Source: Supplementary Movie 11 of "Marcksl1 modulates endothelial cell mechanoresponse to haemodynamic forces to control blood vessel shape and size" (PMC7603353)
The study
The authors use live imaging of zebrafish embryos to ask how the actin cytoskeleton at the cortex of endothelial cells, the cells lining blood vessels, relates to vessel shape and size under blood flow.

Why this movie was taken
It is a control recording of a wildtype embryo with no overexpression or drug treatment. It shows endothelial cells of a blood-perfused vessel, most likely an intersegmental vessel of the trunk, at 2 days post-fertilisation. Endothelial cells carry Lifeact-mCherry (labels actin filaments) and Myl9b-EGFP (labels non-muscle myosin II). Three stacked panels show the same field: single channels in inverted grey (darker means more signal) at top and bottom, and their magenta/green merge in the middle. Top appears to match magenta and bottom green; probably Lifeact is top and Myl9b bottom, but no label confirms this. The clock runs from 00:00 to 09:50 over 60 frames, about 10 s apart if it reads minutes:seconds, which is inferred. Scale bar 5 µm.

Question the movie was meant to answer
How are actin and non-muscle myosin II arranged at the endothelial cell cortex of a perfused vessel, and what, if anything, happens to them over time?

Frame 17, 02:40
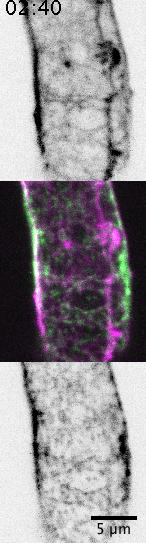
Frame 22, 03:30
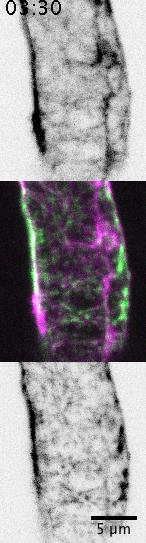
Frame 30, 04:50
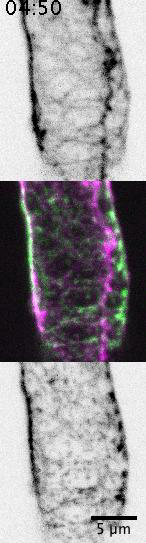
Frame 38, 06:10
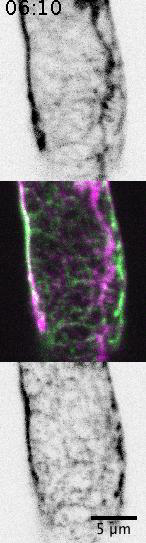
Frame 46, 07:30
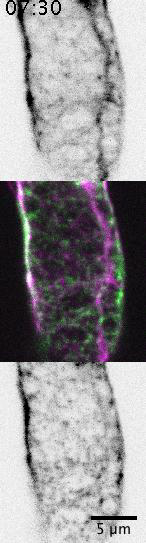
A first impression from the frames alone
Inner band becomes kinked where a myosin-bearing rung attaches, and the kink outlasts the rung. Seen: at 03:30 the inner band runs nearly straight past the site. As the curved rung gains Myl9b (04:00-04:50) a Y-shaped connection appears, and by 04:40-04:50 the band bends toward the rung, with its attachment point offset by very roughly 1 µm from the band just above. The rung loses definition by 05:20-05:40, yet the bend is still present at 06:10-07:10. Established: contractile bundles anchored at junctions can deflect them, and junctions can stabilise a deformation by remodelling. Inference: this is the best local mechanical signature in the movie. A rung may pull on a probable junction, and the junction then keeps the new shape instead of springing back. Oblique growth of actin on the upper part of the band would also make a bend.

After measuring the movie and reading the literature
Vessel-wall actin band bends and stays bent
In one young fish blood vessel, a band of actin that may be a cell border bends by about half a micrometre and stays bent, but the timing does not settle whether the myosin-rich strand that joins it pulled it.

What cannot be tested comes first: this is one bend, at one site, in one movie, with no junction marker, no depth data and no cut. None of four other movies opened allows a repeat.

In this wildtype intersegmental vessel a lengthwise actin band, probably a junction, runs inside the right margin and is met by transverse actin rungs. The first reader saw the band kink where one rung gained myosin, and the kink outlast the rung.

The kink is real. Deviation of the band from a local chord is about zero in frames 1-15, 0.28 µm at 23-25, 0.34 at 27-31, 0.40 at 39-44 and 0.50 at 54-60, against 0.03 µm frame noise; synthetic bends are recovered, and 27 tracing settings agree that it exists. The rung's myosin pulse is real: 39, then 83, then 47 units.

The timing does not decide the cause. With wider chords the bend starts at frames 17-18, 50-80 s before rung myosin rises at 23-25. With the tightest chord the threshold onset is frame 21-22, a lead of only 10-40 s, and most growth then coincides with the rung: 0.31, 0.38, 0.50 µm, easing to 0.41 as myosin drops. That pattern is what a pull with partial retention would give. Bend size on this chord also correlates with rung Lifeact (r = 0.55) and weakly with Myl9b (r = 0.27), though Myl9b fails on wider chords.

Other measurements go against a pull. The apex reaches its distance from the right margin (2.90 µm) by frames 23-25 and stays there through the peak, although it does move inward relative to the left margin afterwards (8.14 to 7.87 µm). Bending rate does not follow Myl9b. One of two myosin episodes, frames 11-15, came with a straight band. Neither of two other attachment sites shows the relation. Later growth relative to the right margin is mainly the band above the apex nearing that margin, with thickening after frame 50. Tilt or refocus remains possible.

I favour slow local remodelling, with the rung at most contributing, at about 50%; a pull at about 25%. The source paper uses the movie for fluctuating cortical actomyosin and Fig. 8c plots intensity in one box, not the band. PMC12848307 already shows circumferential bundles at endothelial junctions deforming boundaries reversibly in these vessels. What might be new is only the retention of shape, seen once.

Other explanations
(a) Rung pulls and the band keeps most of the shape (first reader), about 25%. For: tight-chord growth at frames 22-34, about four fifths retained, level correlations above, inward apex motion relative to the left margin; tension on circumferential bundles in this vessel type (PMC12848307). Against: onset before the rung, no apex motion relative to the right margin during the peak, no rate correlation, 1 of 2 episodes without a bend, 0 of 2 other attachment sites with a positive bend-Myl9b correlation of note (y 102: -0.01 to 0.07; y 141: -0.30 and -0.51, -0.41).
(b) Delayed pull by the first episode (frames 11-15), about 8%. For: apex motion follows it at 16-25. Against: n = 1; the second episode is not followed by comparable motion relative to the right margin; no clear positive lag peak, and the highest values in the scan (0.43) are for bending leading Myl9b by 10 frames.
(c) Tilt, rotation or focus change, about 12%. For: falling edge contrast, width change, bends of similar size elsewhere on the band (up to 0.63 µm at y 100, 0.54 at y 106, 0.59 at y 112), some partly tracing jumps. Against: points above, at and below move differently; texture in both channels stays about constant or rises slightly.
(d) Actin added on one side, about 5% as main cause; likely contributes after frame 50.

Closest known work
Nearest: PMC12848307 (opened in part). Same: 2 dpf zebrafish ISV, circumferential actomyosin bundles connected to junctions, their formation coincides with inward deformation of the cell boundary, vessel diameter rises again when they dissipate; recoil after ablation. Differs: bundle-timed and reversible, with perturbations. What would be left as new: a local bend of a probable junction that largely stays after the bundle's myosin drops, seen once, cause untested.
PMC6119192 (opened in part): junction-based lamellipodia, an oscillating ratchet-like junction displacement over minutes in zebrafish DLAV; protrusive, labelled junctions.
PMC4947187 (abstract only): focal adherens junctions under unbalanced actomyosin pulling move in endothelial cells; the abstract describes no such event in an ISV.
PMC8061695 (abstract only): review of partly irreversible cell-shape change and ratchets, epithelia.

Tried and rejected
My first version said the bend clearly forms before the rung and that this refutes pulling; a check showed the lead shrinks to 10-40 s with the tightest chord and a check showed level correlations with the rung, so I withdrew 'refuted'. A first bend measure let the apex float and stuck at its window edge in frames 15-22. A first Myl9b measure mixed two rungs and gave rate correlations of 0.4-0.5 over frames 15-43; not seen with the cleaner measures. Correlations of apex-to-right-margin velocity with Myl9b are negative (-0.34), which counts against pulling. Bending rate correlates negatively with rung Lifeact (-0.25 to -0.30). The upper site shows a 0.79 µm value at frames 15-18 that is probably a trace jump and was not used.

